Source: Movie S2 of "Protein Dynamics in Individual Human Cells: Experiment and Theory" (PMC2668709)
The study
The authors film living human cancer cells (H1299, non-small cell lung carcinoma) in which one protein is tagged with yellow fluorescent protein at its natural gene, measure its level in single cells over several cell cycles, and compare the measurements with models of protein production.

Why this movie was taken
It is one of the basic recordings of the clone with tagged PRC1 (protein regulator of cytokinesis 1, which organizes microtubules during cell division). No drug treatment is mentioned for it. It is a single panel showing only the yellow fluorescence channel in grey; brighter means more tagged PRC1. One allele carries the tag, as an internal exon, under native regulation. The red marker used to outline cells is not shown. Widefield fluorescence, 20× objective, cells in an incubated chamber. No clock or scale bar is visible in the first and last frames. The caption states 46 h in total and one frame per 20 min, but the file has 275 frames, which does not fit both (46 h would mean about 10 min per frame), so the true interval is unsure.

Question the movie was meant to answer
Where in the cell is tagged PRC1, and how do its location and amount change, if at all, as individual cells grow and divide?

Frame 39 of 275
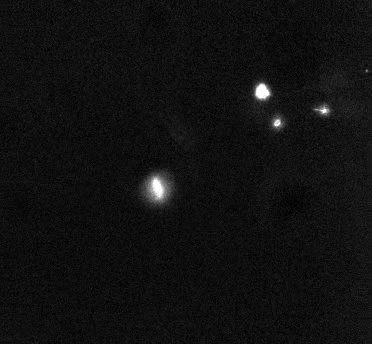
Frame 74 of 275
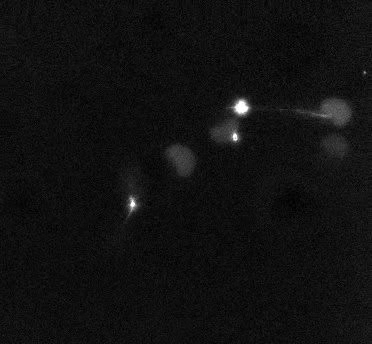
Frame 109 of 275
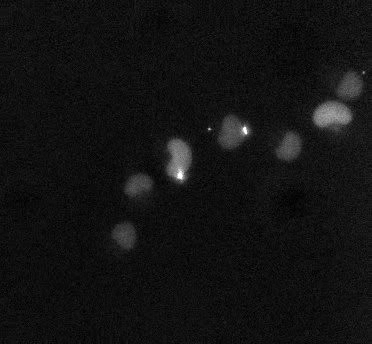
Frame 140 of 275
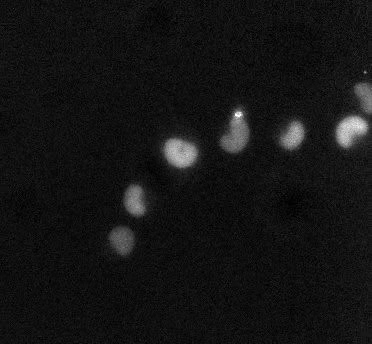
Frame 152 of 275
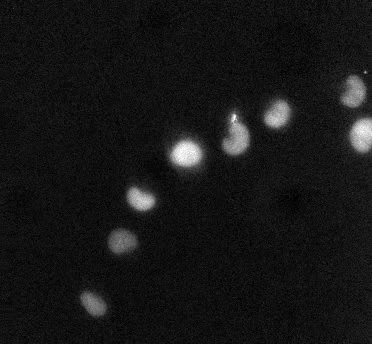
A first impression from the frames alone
Post-division PRC1 refilling slows in the second generation of two families but not in the brightest family. Seen by eye: in the first round, daughter nuclei become detectable about 30-45 frames after division in all three families (visible by frame 55, and by 79-87 for the curved-nucleus pair). In the second round, the brightest family's daughters are again visible about 35 frames after division (divided about 166, clear at 201). The very bright sister's daughter is clear at 243, about 42 frames after dividing. The ring-bearing and small-nucleus cells' daughters, from divisions at about 172, are only faint near 235-243, and the brighter and dim sisters' daughters are also faint about 60-70 frames after division. Inference: the rate or start of PRC1 resynthesis differs heritably between families, perhaps through a longer G1/quiescence-like phase with low E2F and FOXM1 activity. Illumination stress or crowding could also slow some families. Uniform bleaching alone should not spare one family. The notes describe refilling but not this generation-by-family difference.

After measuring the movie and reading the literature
Second-round daughters delay PRC1 return in two families
In one movie, all eight second-round daughters of two cell families waited longer after division before tagged PRC1 rose again than any first-round daughter did, while the three measured daughters of the brightest family did not; why is untested.

Untested first: no marker of S phase or CDK2, no reduced-light run and no second set of lineages exists in these files, so neither the cause nor heredity can be decided here.

When these cells divide, most PRC1 leaves with the midbody and daughter nuclei go dark, then refill later in the cycle. The first reader saw refilling take longer the second time in two of three families. Measurement supports this. Using phase images to hold on to dark nuclei, I followed 17 daughters. Six of six first-round daughters crossed a fixed level 20-42 frames after anaphase. In the second round, three of three measurable daughters of the brightest family crossed at 25-32 frames, while eight of eight daughters of the other two families crossed at 55-96 or had not crossed at 69 when the film ended. The level is about three times the highest value in empty boxes.

The wait is what changed most. After it, family B climbed as before; family C climbed about 40% more slowly; the bright family climbed faster than before.

Background is constant, late nuclei are sharp in phase, and quick and late daughters lie side by side, so bleaching and focus do not explain it. Late families' mothers were no dimmer than their own mothers. Crowding rose between rounds, yet two quick daughters had four close neighbours and two late ones had one or two.

The simplest reading is a longer G1- or G0-like wait, shared among relatives for one generation. Much goes against a stronger claim. The families were alike in the first round. The grouping was chosen after seeing the data, from three families. Sisters resemble each other overall (p=0.03) but not detectably within the slow families (p=0.20, three pairs). Outside cells include one quick and one late daughter, so 'only the brightest family is spared' is too broad. Unequal stress late in the film remains a serious rival.

The paper already shows wide onset: Fig 5B to about 6.5 h and Text S1 Fig S8G to 12 h. At about 10 minutes per frame, part of the late group falls inside that range; the true interval is disputed between caption and Text S1. The paper reports no level memory across cycles and does not sort onset by generation or family. The nearest opened paper, PMC7018508, shows relatives sharing cycle length while mother-daughter correlation fades. What is left as new is a single-movie PRC1 example of that known kind.

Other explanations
1. Late-film light, medium or crowding stress acting unequally (about 35%, may combine). For: all 8 late cells were born after frame 165; tracked neighbours within 70 px rise from 1-2 (first round) to 3-5 for the B daughters and 3 for the C1 daughters; one outside cell is late too. Against: A1a/A1b have 4 neighbours and are quick, C2a/C2b have 1-2 and are late; the right-edge cell is quick. H1299 is p53-null (established knowledge), which weakens but does not exclude stress quiescence.
2. Mother's PRC1 load (about 4%). Summed mitotic signal, saturated so lower bounds: A0 165k, A1 160k, A2 165k; B0 97k, C0 95k; B1 125k, B2 97k, C1 111k, C2 124k; right-edge 123k. For: the two brightest second-round mothers are the quick ones. Against: B/C mothers were no dimmer than their own mothers, and a 123k mother gave a quick daughter.
3. Bleaching, focus or threshold artefact (under 3%).
4. Long maternal mitosis: not supported; A2 rounded about 14 frames, quick daughter; B2 about 5, slowest.
5. Larger or polyploid A lineage (about 3%, for the steeper A slope): A nuclei are large, but B1 and B1a equally so.
6. Independent slow promoter switching (the paper's model): gives scatter, but not by itself the family split.

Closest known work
Nearest: PMC7018508 (Kuchen 2020, opened by passages): sister, cousin and second-cousin cycle lengths correlate although mother-daughter correlation fades; not explained by spatial inhomogeneity. Same: relatives alike, difference appearing between generations. Differs: whole cycle length in neuroblastoma/ES cells. Left as new here: only that PRC1 onset in three H1299 families shows such a pattern, in one movie.
PMC6433297 (Min & Spencer 2019, opened): p21-high slow-cycling state, heritable beyond one generation, removed by p53 or p21 loss. Differs: p53-competent cells, CDK2 reporter.
PMC8703172 (opened): spontaneous G0 in p53-deficient PC3 cells, rarer and shorter than in 3T3. Differs: no generation or family test.
PMC2668709 (source, opened): onset spread to 12 h, no family analysis.
Abstract only: PMC6299096 (lineage-correlated intermitotic times, not proximity), PMC5364389 (mother DNA damage, p53/p21), PMC5355254 (central spindle genes under MuvB/B-MYB/FOXM1).

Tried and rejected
First masking removed parts of bright kidney-shaped nuclei; replaced and tightened with a distance-from-midbody rule. Summed nuclear fluorescence failed where nuclei merged with midbodies or neighbours, so mean nucleoplasm is used. C1a, B1, parts of B2 and A2 have gaps or dips. My first reading, that only the onset moved and slope was kept, failed for family C. Mother load, nuclear area, maternal mitosis length and neighbour number do not sort quick from late cells. ANLN daughters viewed, not scored.

